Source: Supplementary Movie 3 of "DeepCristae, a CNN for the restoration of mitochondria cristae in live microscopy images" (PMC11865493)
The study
The authors train a neural network, DeepCristae, to restore cristae (folds of the mitochondrial inner membrane) in low-resolution fluorescence images, and test it on several kinds of live microscopy.

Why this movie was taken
It applies the method to mitochondria filmed together with endo-lysosomes. Live human RPE1 cells were incubated for 4 h with CellMask Plasma Membrane Deep Red (PMDR, red; labels membranes of the whole endo-lysosomal pathway) and for the last 15 min with PKMITO-Orange (PKMO, green; mitochondria). Imaging was by spinning-disk confocal with a Live-SR super-resolution module: 20 planes per stack, 1.86 s per channel, 60 time points, shown as maximum projections in the related figure. The film is an edited montage of the full field and four zoomed regions. Data are shown before and after processing: DeepCristae for green, denoising and deconvolution for red. The interval between displayed frames is not stated. Scale bars are labelled 5 (opening view) and 2 (closing view), presumably µm.

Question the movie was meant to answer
How do mitochondria and endo-lysosomes move and behave relative to each other over time, and what internal mitochondrial detail can be seen before and after processing?

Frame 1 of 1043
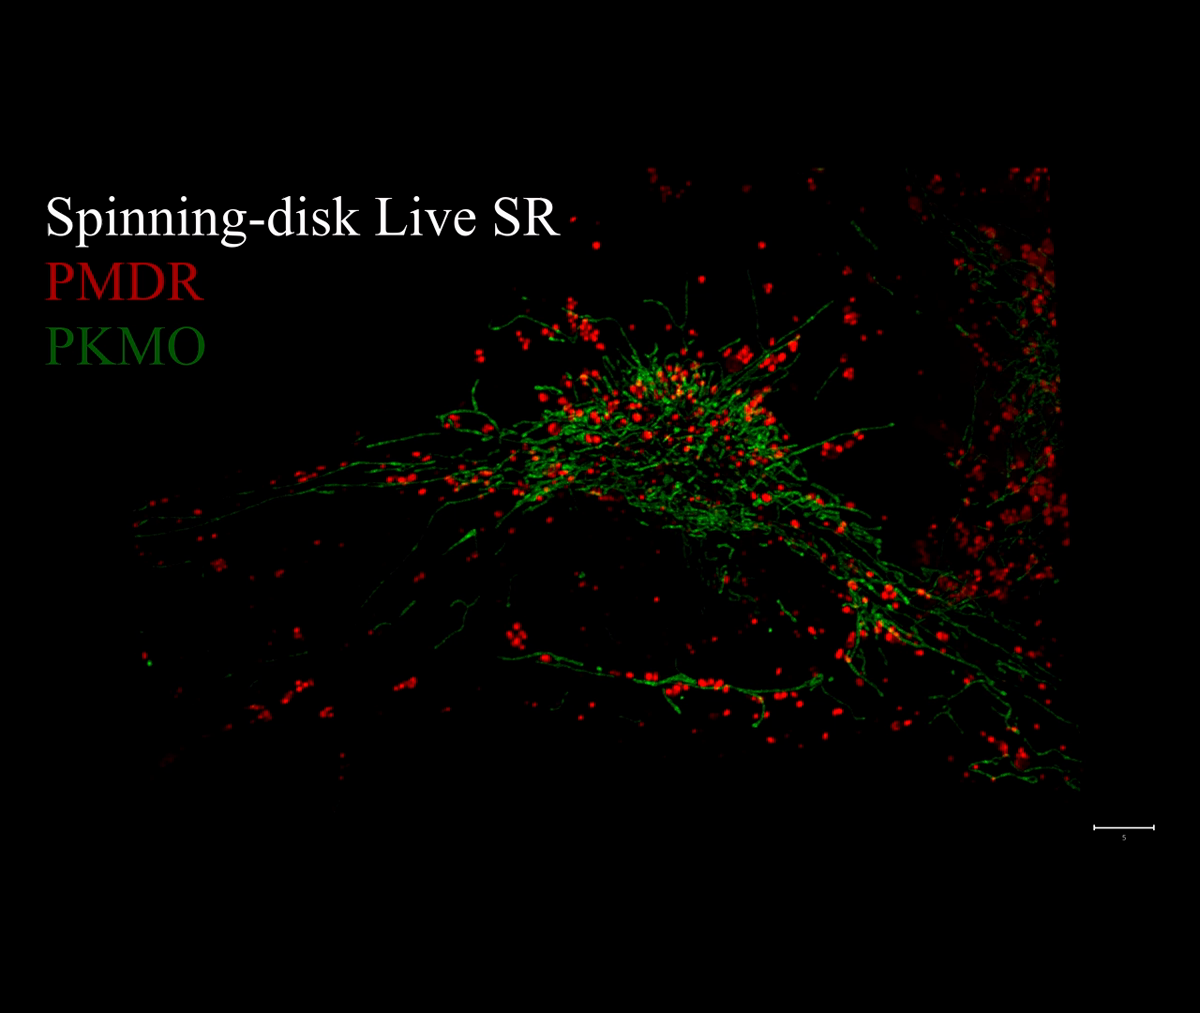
This RPE1 cell is running two organelle systems through the same cytoplasm. Its mitochondria make ATP on cristae, the folds of the inner membrane that PKMO labels. Its endo-lysosomes sort and degrade internalised material, and after 4 h of uptake PMDR marks compartments from early endosomes to lysosomes. In mammalian cells both travel on microtubules by kinesin and dynein, and they can touch to exchange lipids and ions or to mark sites of mitochondrial division. The experiment asks how they move relative to each other and whether cristae can be resolved while they do.

At the start the mitochondria look healthy: long, thin tubules rather than fragments or swollen spheres. They crowd beside a large organelle-poor oval, probably the nucleus, and fan out from there, as expected if microtubules radiate from a nearby centrosome. Sparse, nearly parallel tubules extend into the long cell arms. Endo-lysosomes are round puncta, concentrated in the same crowded region but also strung along peripheral tubules, notably one on the far side of the oval, suggesting shared tracks or tethering. Because depth is probably projected, overlap does not prove contact. A neighbouring cell is rich in endo-lysosomes. Cristae cannot be made out at this scale, and one frame cannot show movement.

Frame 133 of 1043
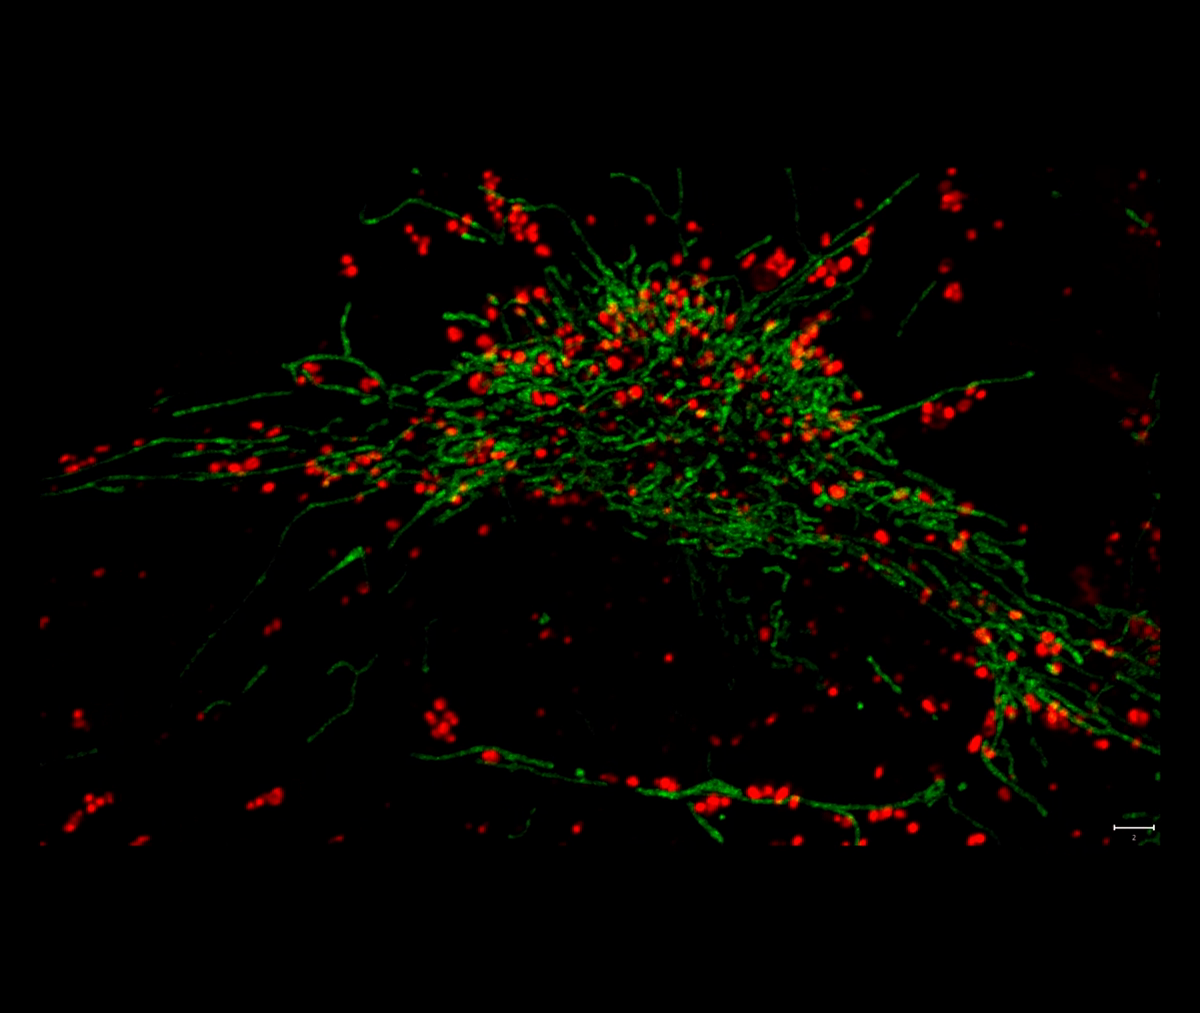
The organelles show no detectable movement here: mitochondria and endo-lysosomes keep one arrangement while the view enlarges and tilts slightly, so the montage is holding a single time point. The apparent growth is magnification, not spreading. The small changes in spacing between puncta and tubules come from organelles at different depths shifting against each other as the viewing angle changes, not from transport. The long tubules have not fragmented or swollen, but at one moment this says only that the cell was not obviously stressed when imaged.

The closer view shows the layout better. Several endo-lysosomes are strung along the long mitochondrial tubule on the far side of the nucleus, with a small cluster near its end. Such alignment could reflect tethering, a shared microtubule or confinement in thin cytoplasm. Because no real time passes, it cannot be called persistent, and projected depth still prevents proof of contact.

PKMO looks uneven along many tubules, perhaps reflecting inner-membrane organisation, but separate cristae remain unresolved.

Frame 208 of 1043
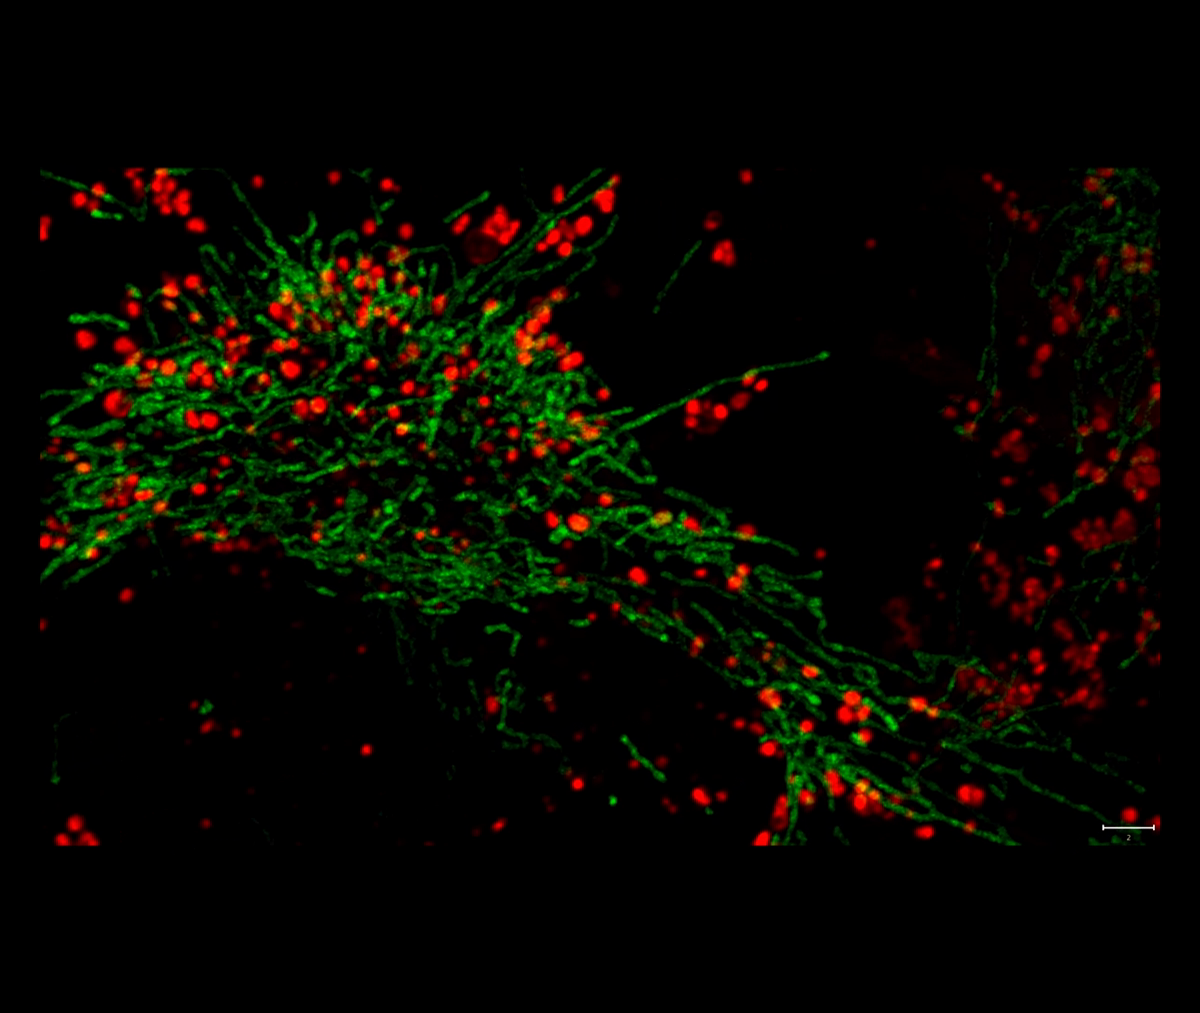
The two organelle systems are still held at one time point: the field slides toward the neighbouring cell while enlarging and tilting, so neither the sideways drift nor slight changes in spacing are transport. The view brings up endo-lysosomes beside a solitary mitochondrial tubule that projects from the crowded zone. Like the chain on the far side of the nucleus, this pairing fits tethering, a shared microtubule track or confinement, but one moment cannot show whether it lasts or involves contact.

Some PMDR compartments are larger and dimmer, with bright puncta against them, probably endosomes and lysosomes of different size or membrane content. In the nearer arm, one compartment is positive for both PMDR and PKMO. It could be an overlying mitochondrion, engulfed mitochondrial material or dye carry-over; this view cannot decide.

The neighbour's sparse, thin mitochondria now appear among dimmer, clustered endo-lysosomes, perhaps because it took up less PMDR or lies out of focus. No fission or fusion can be judged from a single moment.

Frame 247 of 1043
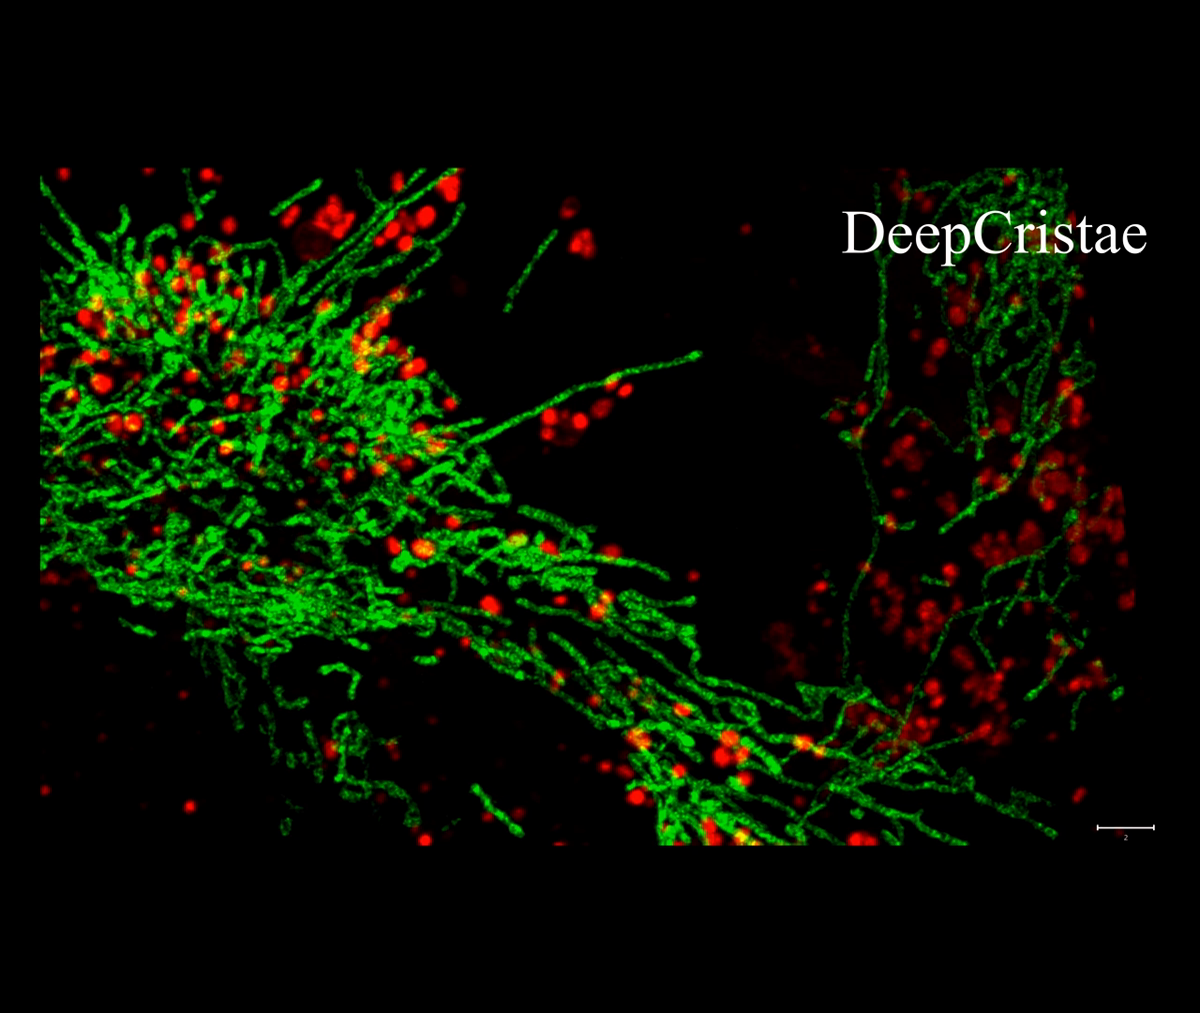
The organelles barely change over this interval; what changes is how much of the mitochondrial interior can be read. PKMO brightens and sharpens abruptly in both cells as DeepCristae restoration begins, so this is not a rise in membrane potential or mitochondrial mass. The endo-lysosomes beside the solitary tubule keep their spacing from its tip once magnification is considered. Puncta that seem lost in the crowded zone are mostly hidden by the stronger PKMO signal or have left the view.

Isolated tubules now show a beaded pattern of bright and dim patches. Cristae stacked across a tubule, with matrix between them, would produce this, although a restored pattern needs checking against the raw signal. Overlapping tubules beside the nucleus still blend together.

The neighbour's mitochondria are not as sparse as I said: long tubules form a fuller network and run among its endo-lysosomes, previously hidden by weak signal. The mixed PMDR/PKMO compartment in the arm persists, its origin unresolved.

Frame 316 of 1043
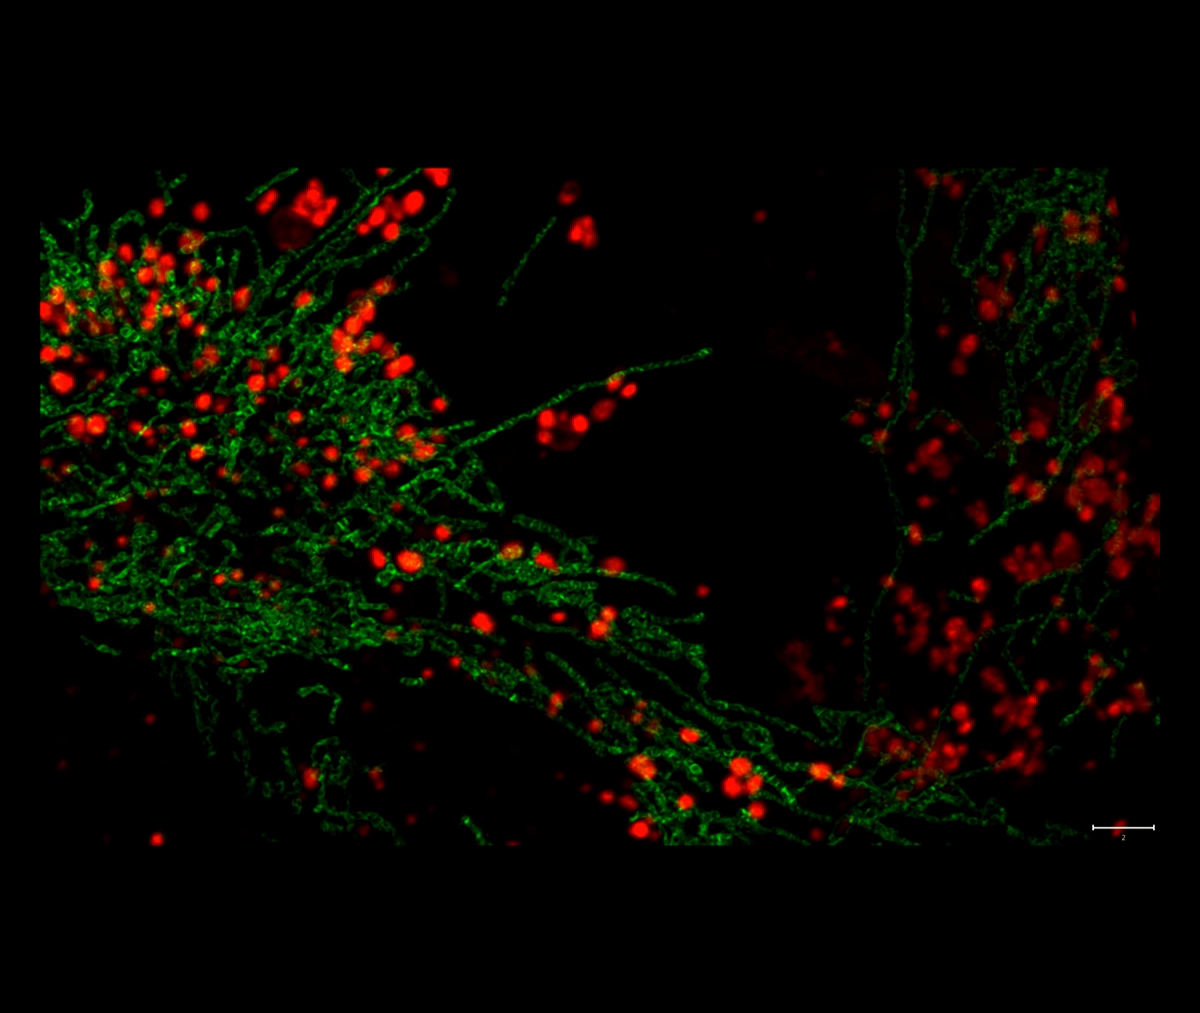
The organelles keep their arrangement almost exactly, down to the endo-lysosomes beside the solitary tubule; only the magnification shifts slightly at the end. The montage may be holding one time point, so this stillness should not be counted as extra evidence for tethering. PKMO dims abruptly in both cells while tubule shape and number stay the same, so this is a display change rather than depolarisation.

With the signal no longer saturated, mitochondria that looked solid beside the nucleus resolve into separate tubules with brighter edges, dark gaps and, in places, ladder-like cross-bars. PKMO labels inner membrane, so the edges are probably inner boundary membrane, the bars cristae or cristae clusters, and the gaps matrix.

Puncta hidden in the crowded zone reappear, supporting that earlier reading. Many apparent PMDR/PKMO overlaps fade, so their strength depended partly on display level; the mixed compartment in the arm still carries weak PKMO, its origin unresolved.

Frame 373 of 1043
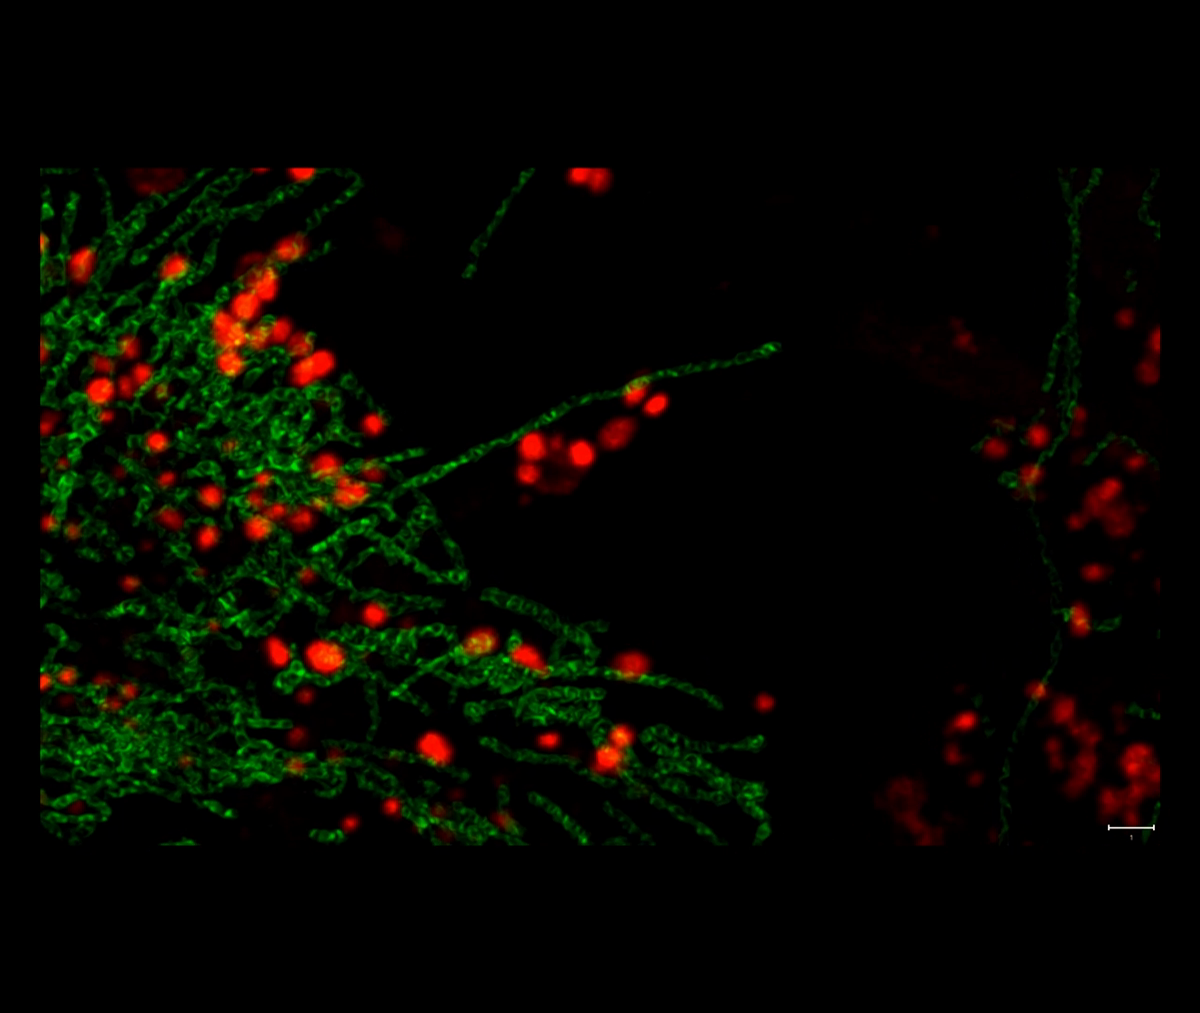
Neither organelle system visibly moves here: once the change of scale is allowed for, the endo-lysosomes keep the same spacing from the solitary tubule's tip, and the nearby tubules keep their shapes. The montage is probably still enlarging a single time point, so this adds nothing for or against tethering.

The enlargement does reveal more of the inner membrane. Mitochondria are roughly 0.3 µm wide, with PKMO-bright edges joined by short cross-bars around dark spaces, clearest in the isolated tubules below the crowded zone. Cristae in mammalian mitochondria are often only about 0.1 µm apart, so these more widely spaced bars are probably a subset or groups of cristae. Such fine detail also depends on DeepCristae's restoration.

In the arm's mixed compartment, PKMO looks patchy rather than uniform, favouring an overlying or engulfed mitochondrion slightly over dye carry-over. Beside the solitary tubule, bright puncta surround a dimmer PMDR area, perhaps lysosomes docked on a larger endosome or simply a projected cluster.

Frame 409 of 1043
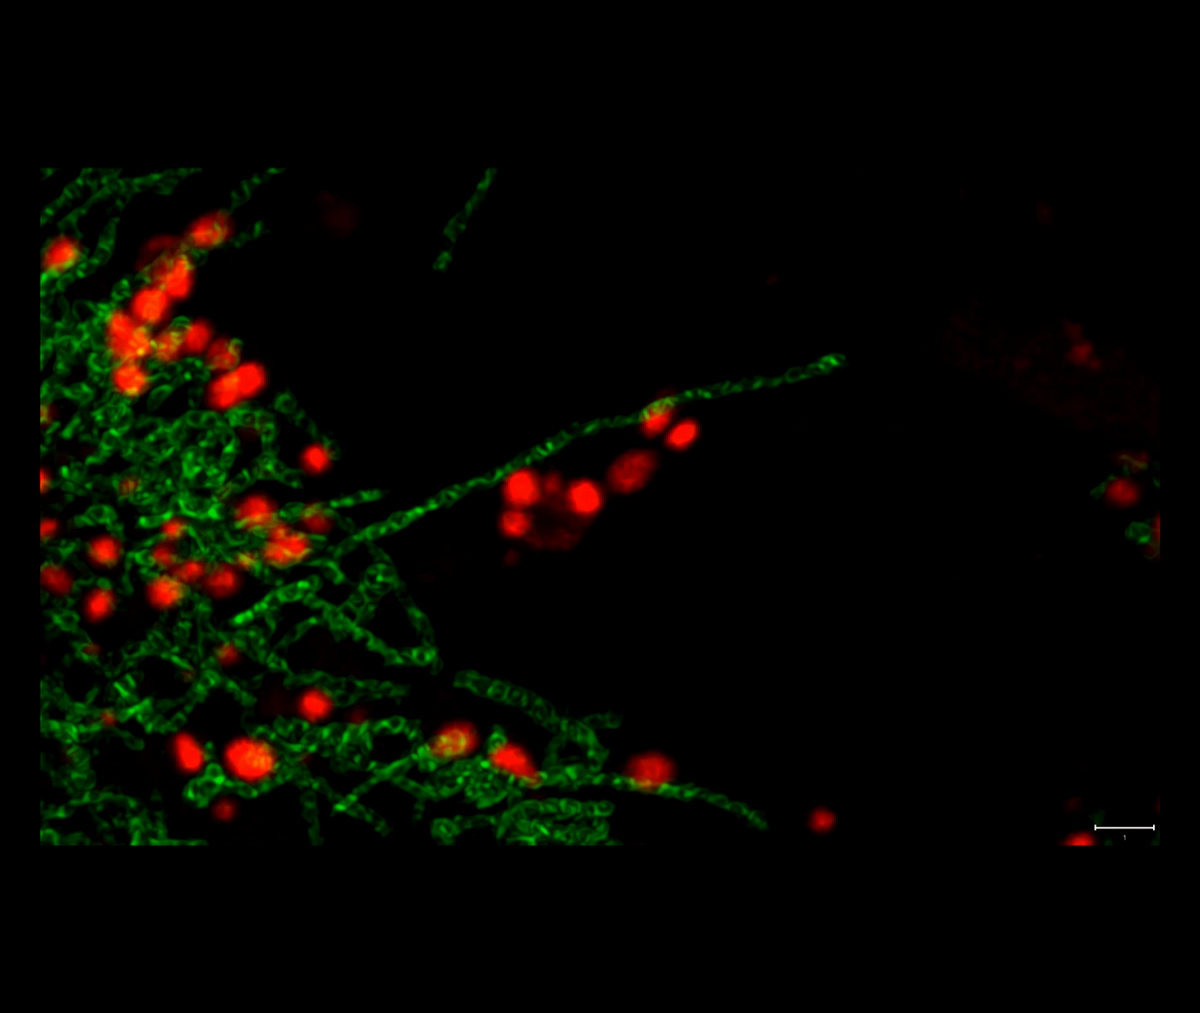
The organelles do not visibly move: with the enlargement allowed for, the endo-lysosomes keep their spacing from each other and from the solitary tubule's tip. This is probably still one time point, so it says nothing about mobility or the duration of contacts.

The closer view does narrow the tethering idea. Only about two of the endo-lysosomes beside the solitary tubule overlap or abut it; the others lie a few tenths of a micrometre away. Membrane contact sites in other cells span only about 10–30 nm, so my earlier "pairing" cannot mean that every member is tethered directly. A shared microtubule, links between endo-lysosomes or confinement would fit better for the rest.

Inside that tubule, PKMO-bright edges and cross-bars continue nearly to the tip, suggesting cristae are distributed along its length. Beside the nucleus, the small rings could be matrix spaces bounded by inner membrane or merely overlapping tubules in projection.

